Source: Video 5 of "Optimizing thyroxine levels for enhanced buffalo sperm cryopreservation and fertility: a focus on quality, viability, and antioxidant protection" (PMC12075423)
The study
The authors add thyroxine (T4) at several concentrations (0.25, 0.5, 0.75 and 1 µg/dL in the main experiment) to a Tris–egg yolk extender used to dilute and freeze pooled semen from Italian buffalo bulls. They then test sperm motility, other quality measures and fertility, after 4 h equilibration at 4°C and after freezing and thawing.

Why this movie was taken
The caption gives it as the control, meaning extender without thyroxine; the other videos show the T4 doses. It is a single-panel light-microscope view of sperm, with no fluorescent marker described and no labels in the frames. For motility assessment, 5 µl of semen was placed in a Makler chamber prewarmed to 37°C and analysed with a computer-assisted sperm analysis system over eight random fields. Whether this clip shows equilibrated or thawed semen is not stated, nor are the magnification, scale or frame interval. The file has 211 frames of 800 by 600 pixels.

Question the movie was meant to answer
How do sperm in extender without added thyroxine move, how many are moving, and in what manner?

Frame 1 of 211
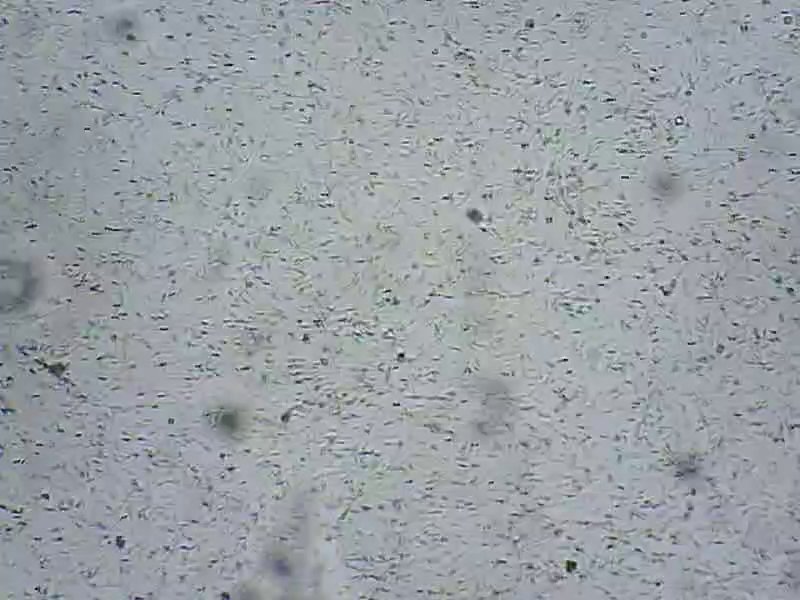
Buffalo sperm are suspended here in Tris–egg yolk extender with no added thyroxine, giving the baseline against which the hormone doses will be judged. Each cell is a flattened head carrying condensed DNA, a midpiece packed with mitochondria, and a flagellum. Dynein motors in the flagellum burn ATP to slide microtubules and bend the tail, and mammalian sperm draw that ATP from both mitochondria and glycolysis. Tris buffers the medium, while yolk lipoproteins are known to protect sperm membranes during cooling. Chilling and freezing can still damage membranes and mitochondria and raise oxidative stress, so motility is a sensitive readout of surviving function. Thyroxine might alter that energy supply, but this clip can only supply the untreated reference.

The population is dense and mostly dispersed, with many hundreds of small dark heads and only a few compact clumps, which could be aggregated sperm or yolk and other debris. Many cells lie along one shared axis, though neighbouring patches are more mixed. That alignment probably reflects flow from loading the chamber, or sperm orienting to such flow. A single frame cannot separate swimmers from drifting or dead cells; later frames must show whether individuals change position independently of their neighbours.

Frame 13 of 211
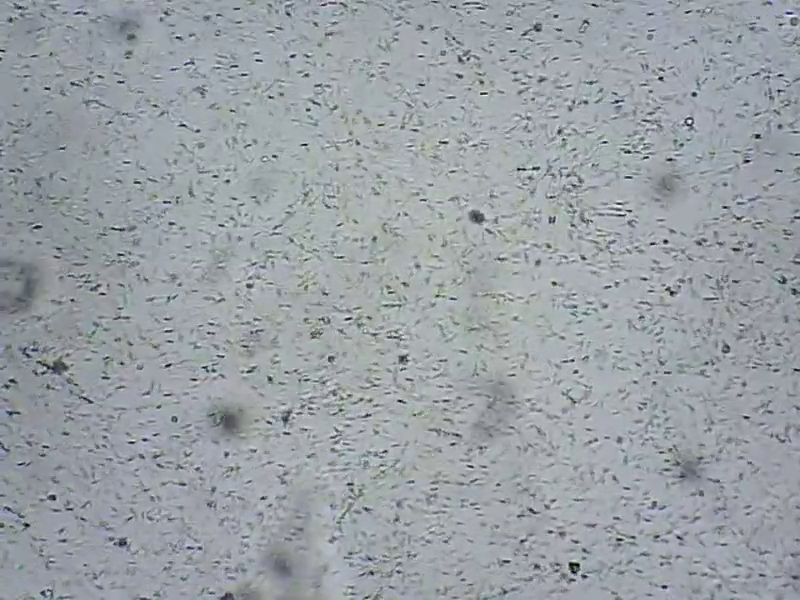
The untreated sperm are carried along together by a weak flow, and no cell clearly swims out of it yet. Heads keep their neighbours from frame to frame and shift about two-thirds of a head length over these twelve frames, in the same direction and at about the same rate as the round, non-swimming particles. Nearly all the heads that can be followed stay within this shared drift, so it says nothing about dynein or ATP: a dead cell would be carried just as well. Sperm could still be beating without headway, since the tails are not resolved.

Drift differs from place to place, probably because flow slows near the chamber walls. It runs roughly along the axis shared by many sperm, which supports the idea of flow-related alignment. Bull sperm that swim are known to turn upstream in shear flow (PMC4031982), but head-to-tail direction is not clear enough here to test that. A few of the faintest, fastest heads may be lost to blur and compression, so a small motile fraction is not excluded.

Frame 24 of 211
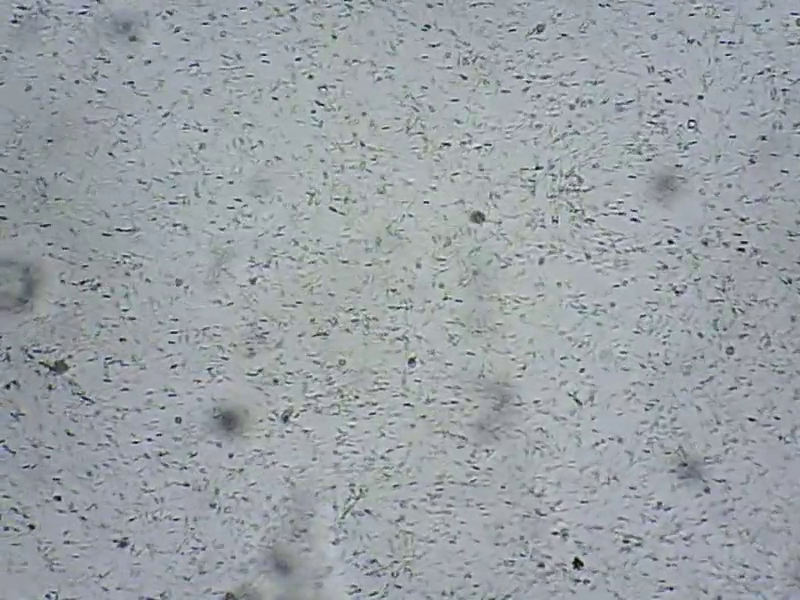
The untreated sperm continue to ride the flow as a nearly intact pattern, with no clear swimmer among the heads that can be followed. Neighbours move together by about two-thirds of a head length, and the small shape changes of individual heads, such as darkening or tilting, occur without the cells leaving their places. Such flicker could come from cells rolling or changing depth, or from compression, so it is not evidence of flagellar beating.

Not everything drifts equally. A small paired body just below the dense patch moves at about half the rate of the heads beside it, one particle near the centre hardly moves, and another below it travels noticeably farther. They probably sit at different depths, since flow slows near chamber walls, or the slow ones may be partly stuck. Neighbours can therefore separate slowly without swimming. The compact clump beside the blurred debris is fixed while drifting heads pass across it, which is enough to change its outline. Motile and progressive fractions cannot be judged here.

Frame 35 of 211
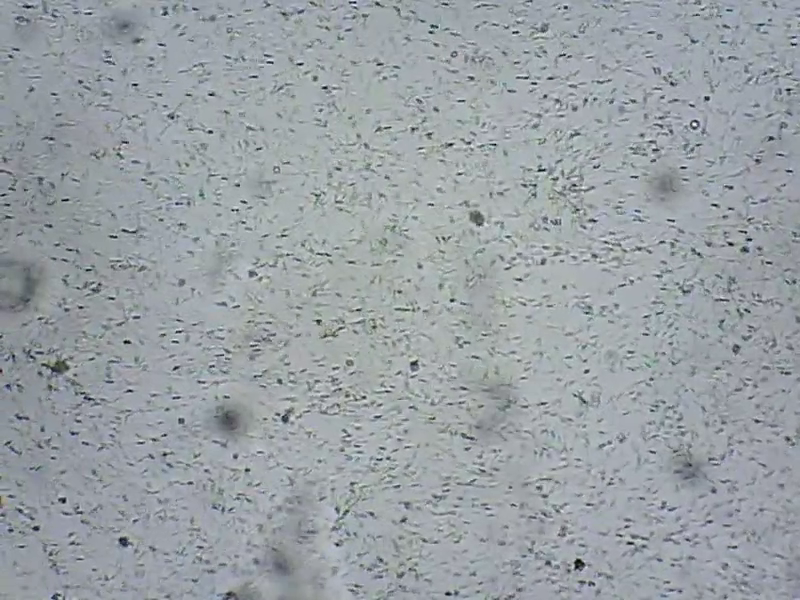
The first sperm that clearly swim appear here, and they are few. About three faint heads travel mostly against the common drift, roughly along the axis shared by the population, at about a third to half a head length per frame, several times faster than the fluid. Only self-propulsion can carry a cell upstream, so these flagella still have working dynein and usable ATP without added thyroxine. Upstream swimming is how motile bull sperm respond to shear flow (PMC4031982), but so few cells cannot show a preference.

Around them the great majority of heads keep their neighbours and move downstream together by about two-thirds of a head length, as the round particles do. They may be immotile or beating without headway. The common orientation therefore belongs mainly to passively carried cells, which an ongoing flow can align without any swimming.

The central particle, the compact clump beside the blurred debris and the dense, mixed patch of sperm hold position, as material held at a chamber surface would.

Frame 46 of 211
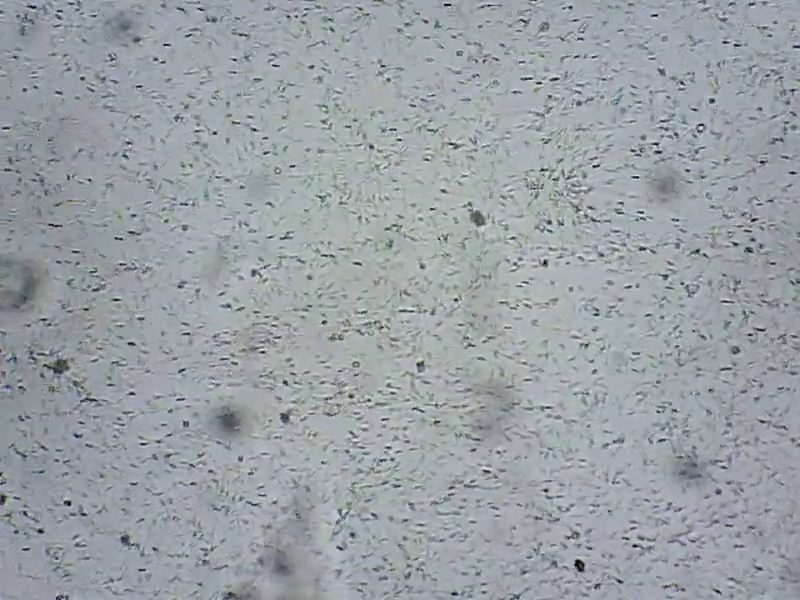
A small number of untreated sperm swim while nearly all the others are carried by the flow. The faint heads moving upstream continue into this interval, and below the dense patch another begins to run across a clearer space along a shallow arc, about a third of a head length per frame and some six times faster than the drift. These cells must still couple ATP use to flagellar bending. Other heads hold their arrangement and shift together by about two-thirds of a head length, which the fluid alone explains.

The dense, mixed patch behaves differently from both: its cells scarcely move while the surrounding heads stream past, and slender elements around it lie at varied angles, some roughly radial. Its sperm are probably stuck to one another or to a deposit on the chamber surface; whether their tails beat is not visible. The small compact clump beside the blurred debris does not move, and its changing outline is explained well enough by drifting heads overlapping it.

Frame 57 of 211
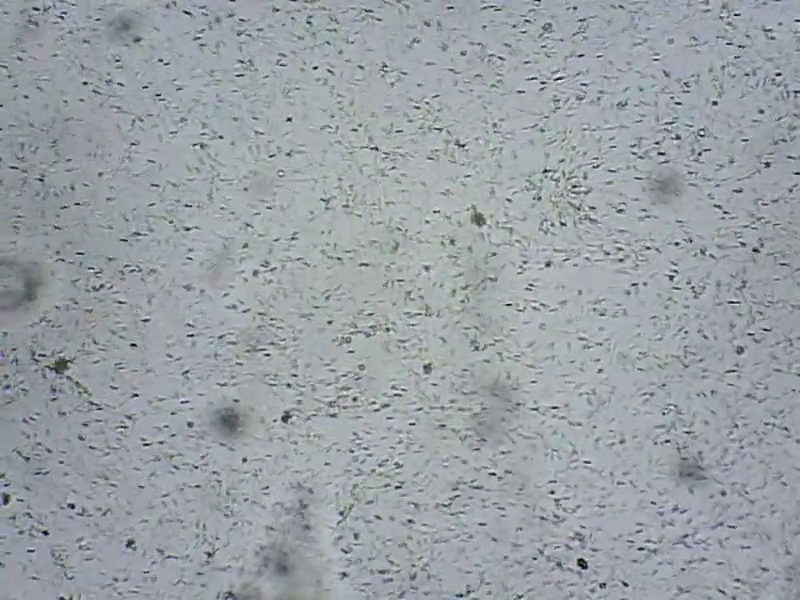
The cell below the dense patch carries on along its curve, first downstream across the clear space and then turning across the flow, which no drifting body does. A second, faint head elsewhere runs downstream several times faster than the fluid. So at least some untreated sperm turn ATP into propulsion, but they are rare against the mass of heads that shift only about two-thirds of a head length and keep their neighbours.

A curved path suggests that the flagellum bends more strongly to one side; in bovine sperm such asymmetric beating gives circular swimming when the cell does not roll around its long axis (PMC8387022). Tails are unresolved here, so that cause is inferred.

The dense patch keeps its place and its loosely radial layout while heads around it stream past. Chance crossing by swimmers cannot explain that, so sperm tethered to each other or to a surface deposit are more likely. Heads sticking together, or to yolk material, is my guess, since contacts are unresolved.

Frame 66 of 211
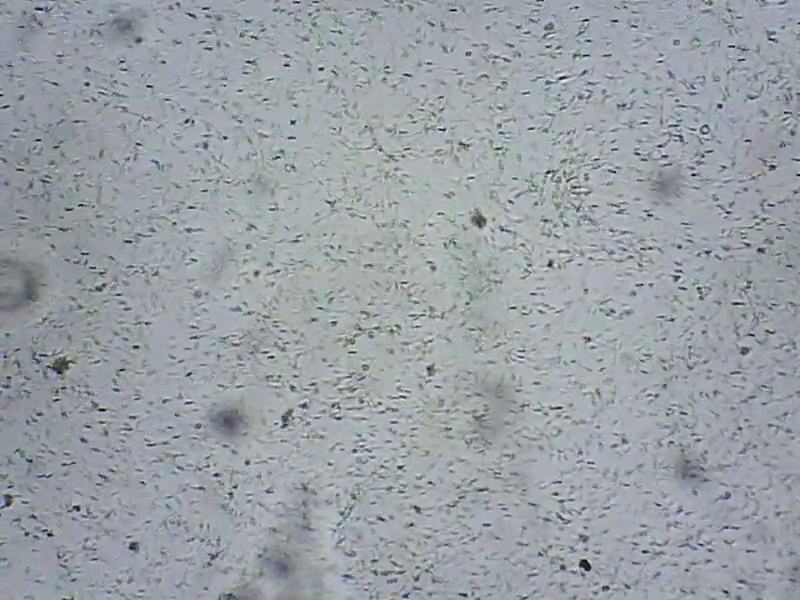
Most untreated sperm still ride the flow, but the cell below the dense patch keeps curving, now passing round the far and lower parts of its loop and back among the drifting heads. Another faint head swims obliquely upstream, and another starts downstream faster than the fluid near the end. Flagellar dynein in these few cells is still being fed ATP. The ordinary heads move about half a head length in unison, as nearby particles do.

An oblique file of slender elements trailing from one clump becomes fainter, but the darker rod at its far end can be followed throughout, creeping downstream more slowly than the free sperm. The file is therefore more likely a strand or a string of adhering cells dipping out of focus than swimmers passing by.

The clump beside the blurred debris shows an elongated outline without moving; small heads lying against it could produce this, so it need not be turning. The dense patch stays put. How many sperm swim, and how straight, cannot be read from so few clear paths.

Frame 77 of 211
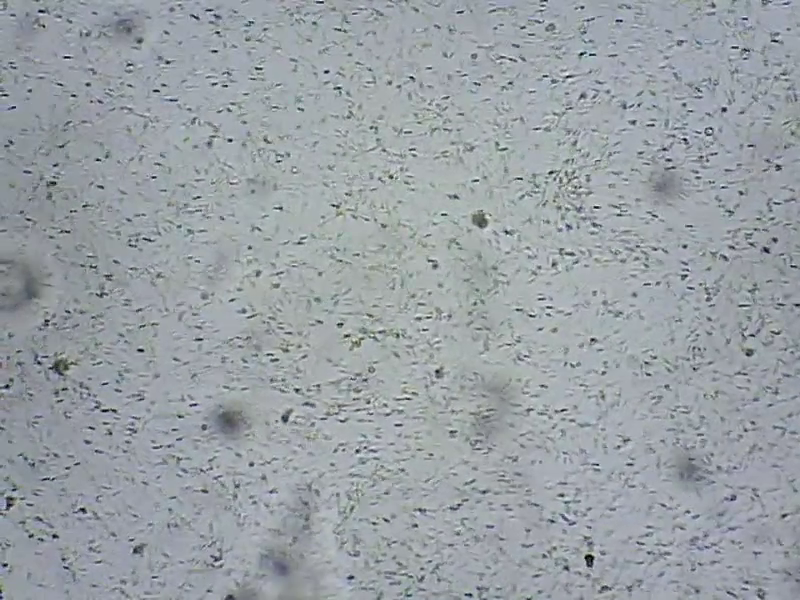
The untreated population remains overwhelmingly passive in its travel. Heads keep their neighbours and drift about two-thirds of a head length, in step with the small ring-shaped and round particles. One faint head crosses downstream at nearly three head lengths to every eight or so frames, several times faster than its neighbours, so some flagella are still powered by ATP. The cell that was looping below the dense patch cannot be picked out reliably while it passes among drifting heads.

The shared alignment persists and the dense radial patch stays in place, still consistent with sperm held together or to a deposit, although its contacts remain unresolved.

A dark compact clump far from that patch turns from oblique to nearly upright while drifting only slightly. Sperm striking it could supply the torque, but slow rolling in the uneven flow would look the same and is enough, so its turning is weak evidence of motility. Motile and progressive fractions remain unmeasured.

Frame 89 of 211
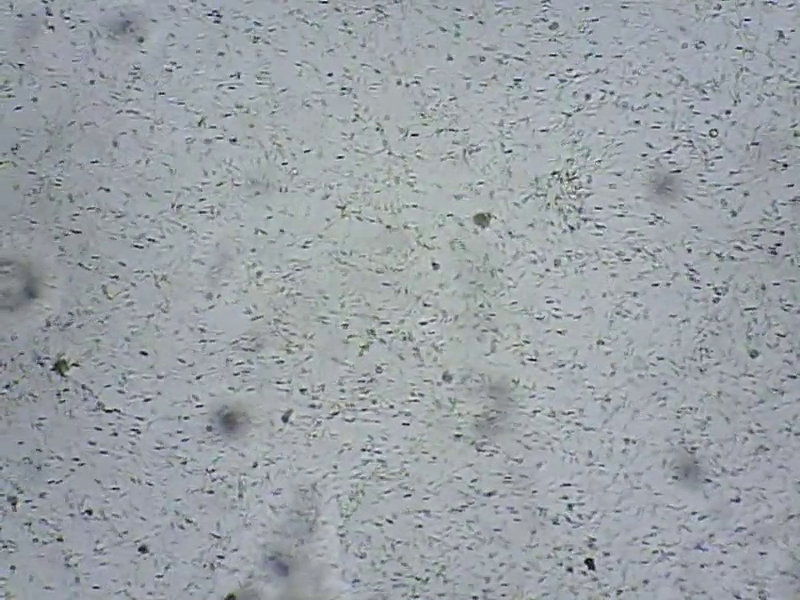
The sperm below the dense patch comes back to the start of its arc and begins to cross the clear space again, which shows that it is swimming in circles rather than passing through. One turn takes about 45 frames on a path roughly five head lengths across, at about a third of a head length per frame. Such a cell has ATP and a working axoneme but gains almost no ground. In bovine sperm, circling follows from an asymmetric flagellar beat in cells that fail to roll (PMC8387022), a likely but unseen cause here. A different head, nearer the centre, swims downstream along a straighter path.

The loose band of roughly parallel heads below the dense patch moves along with the drift, its members mostly keeping their order, so flow rather than traffic of swimmers accounts for it. The radial patch holds its place as these heads pass, which favours attachment. The dark compact clump far from it tilts slightly again, as passive rolling could produce. Motile and progressive fractions remain unmeasured.

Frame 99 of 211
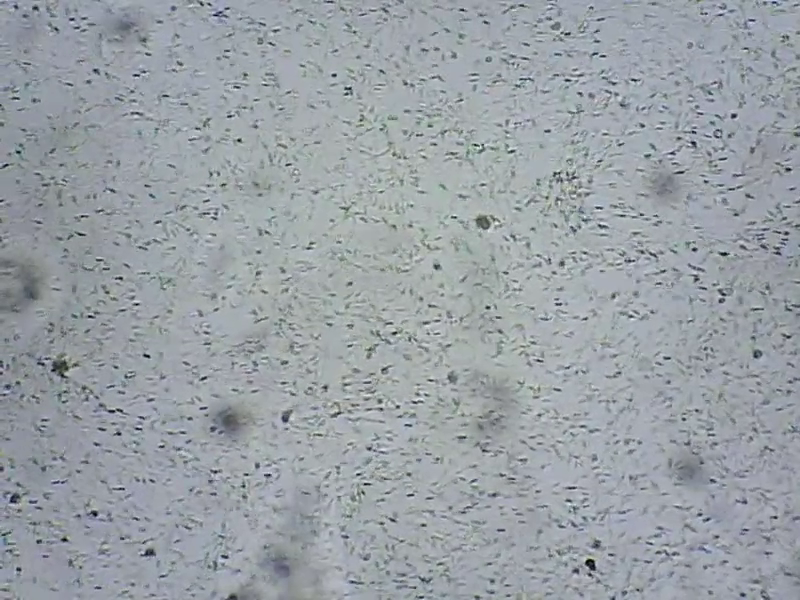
The circling sperm is clearest in this interval: it runs over the top of its loop, downstream across the clear space below the dense patch, then turns down the far side across the flow, while the dark bodies beside it barely move. Its flagellum is therefore generating thrust, about six times the drift speed, but along a closed path. Elsewhere a faint head swims upstream, so a few untreated sperm also make headway against the fluid.

Nearly all other heads keep their neighbours and shift about two-thirds of a head length, as round bodies do. They may be immotile or beating without progress. Orientation varies locally, but many heads lie along the drift axis, as flow could align them without swimming.

A second dark body beside the dark compact clump, faint at first, darkens as it drifts, so it was probably rising into focus rather than arriving; contact with the clump is not established. The dense radial patch stays in place. Motile and progressive fractions remain unmeasured.

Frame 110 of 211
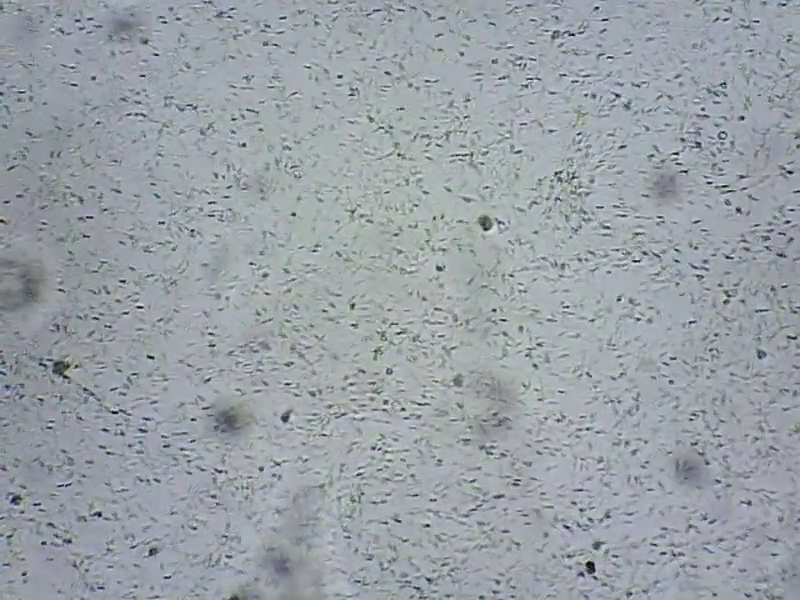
The circling sperm completes the far side of its loop and swings underneath, where it merges with slower heads and becomes hard to separate from them. Until then it moves across the flow, so propulsion by its own flagellum is clear. Nearly all its neighbours still drift as a group by about two-thirds of a head length. Where heads in a stack loosen slightly, differences of flow with depth are enough to part them, and swimming is not required.

The band of heads below the dense radial patch moves downstream as a body. The patch itself stays put, as expected if its sperm are tethered.

The second dark body beside the dark compact clump moves less than half as far as the free sperm. It could lie close to the chamber surface, where flow is slow, or be loosely attached, though contact is unresolved.

The oblique file on the other clump is now dark and continuous, with a rod at its downstream end. Motile and progressive fractions remain unmeasured.

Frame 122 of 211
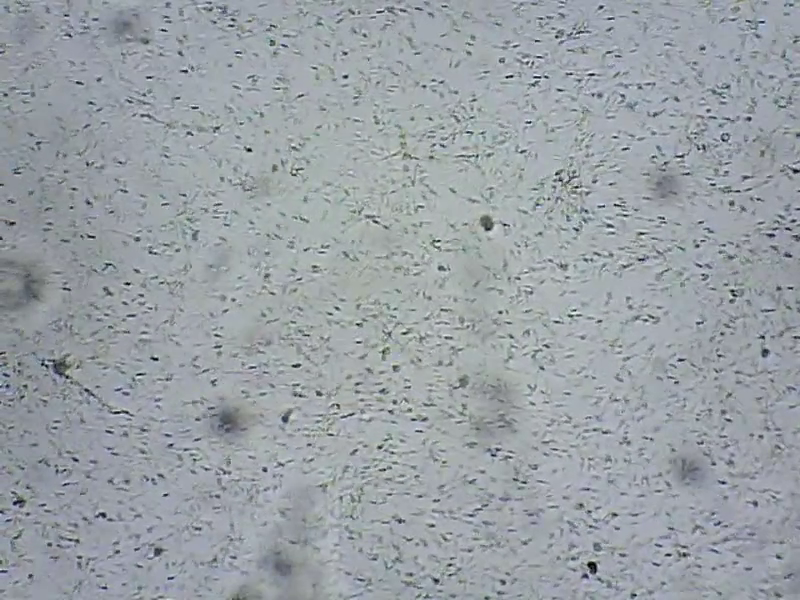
Progressive movement is rare among the untreated sperm here: no head can be followed clearly out of the common drift. The circling cell is somewhere on the lower part of its loop, hidden among slower heads, so its absence does not mean that it has stopped. An angled row of heads beside the oblique chain keeps much the same arrangement as it drifts. Such cells may be immotile, or beating without headway; tails are unresolved, so loss of ATP cannot be told from a damaged axoneme or a trapped head.

The oblique file trailing from its clump now looks longer and more continuous. Its far rod drifts slowly downstream while the clump hardly moves, so the file is probably a flexible strand or a string of adhering cells being drawn out by the flow, anchored at the clump.

The radial patch stays put while free heads pass, still consistent with attachment. The shared alignment is unchanged, and motile and progressive fractions remain unmeasured.

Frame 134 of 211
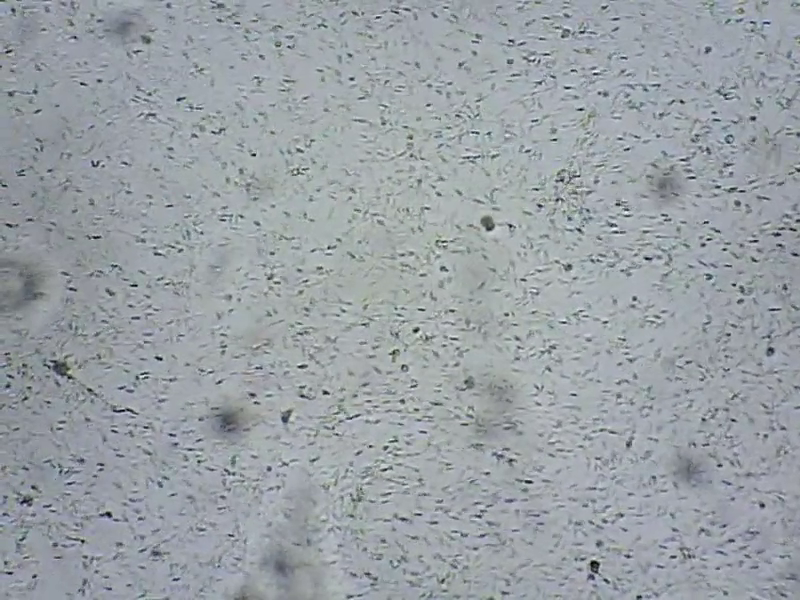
The circling sperm reappears on the upstream side of its loop, climbs across the flow, and starts over the top again, about one turn after its last crossing. It has kept swimming out of sight, and its ATP supply and axoneme still work, but the repeated loop shows no progress of its own. Its neighbours drift together by about two-thirds of a head length and keep their arrangement, so the flow explains their travel.

The oblique file trailing from its clump persists, with its middle a little fainter by the end. The rod at the far end moves downstream farther than the clump does, so the structure is tethered at one end and stretches rather than staying fixed. Sperm adhering along a strand, or a fibre that is not sperm, fits this; swimmers passing by do not. The angled row of heads beside it remains recognisable as it drifts, consistent with cells making no headway.

The shared alignment persists. Motile and progressive fractions remain unmeasured.

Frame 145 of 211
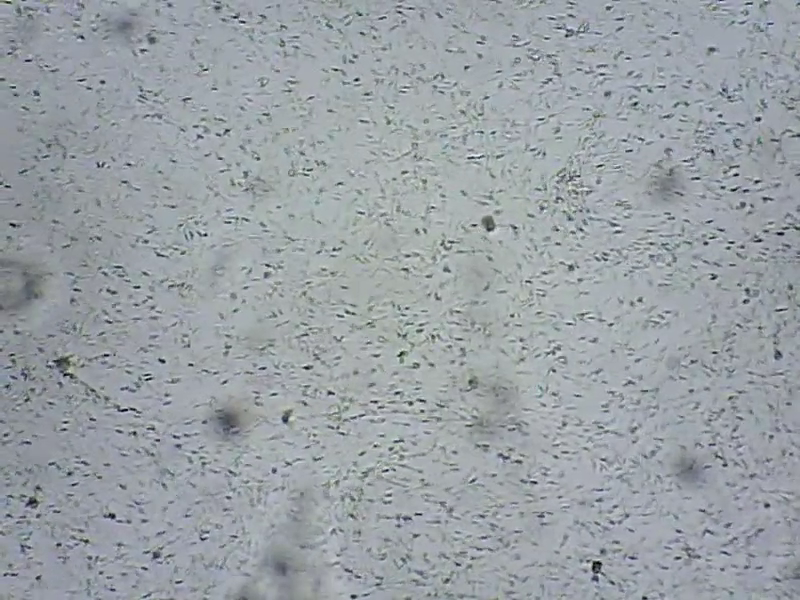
The circling sperm crosses the clear space again and begins to turn down the far side, now through its third pass, so its flagellum has driven steady circling for roughly a hundred frames. A second faint head moves almost straight across the flow in another region. These are exceptions: the other heads that can be followed keep their neighbours and shift about two-thirds of a head length or less with the free particles.

The aggregate behaves as a passive body among them. Its oblique file and clump persist and creep together in the drift direction by less than half a head length, the rod at the far end slightly more than the clump. Free swimmers would have broken the line, which strengthens the case for immotile sperm stuck along a strand, or a fibre holding no sperm. Egg yolk material or membrane changes during cooling could promote such sticking, but that is a guess.

The shared alignment also persists. Motile and progressive fractions remain unmeasured.

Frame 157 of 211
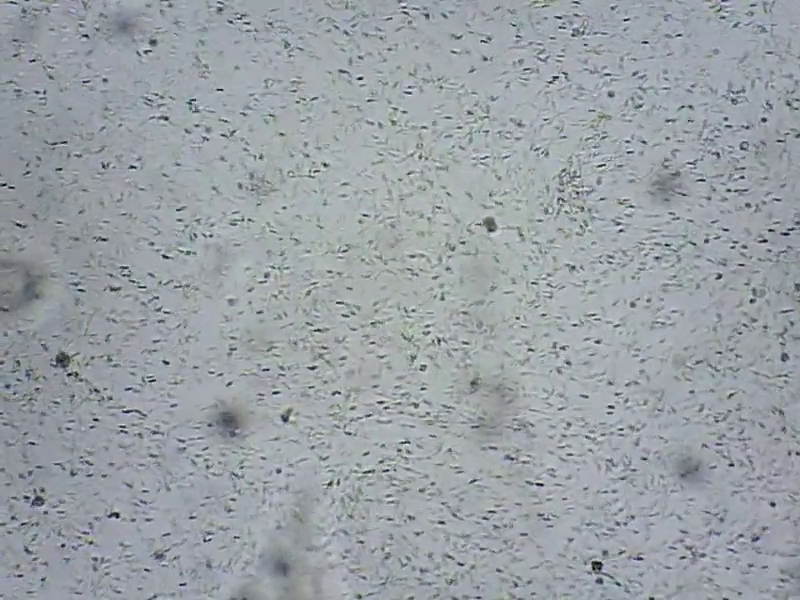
The attached chain becomes less coherent. The oblique file ends short of the dark rod at its far end, a gap between them persists, and the file turns fainter and patchier, while the clump also begins to shift and draws apart from the near end of the file. The rod creeps slightly farther downstream than the clump. Weak adhesion between immotile sperm, or a loose strand pulled by uneven flow, could give way like this. Tugging by beating tails is possible, but parts of the file tilting out of focus could exaggerate the break.

Swimming is still confined to a few visible cells. The circling sperm starts down the far side of its loop before becoming hard to follow, and one faint head elsewhere runs upstream at nearly half a head length per frame, so ATP-driven propulsion continues in both. Other heads drift together by about two-thirds of a head length. The shared alignment and the dense radial patch persist. Motile and progressive fractions remain unmeasured.

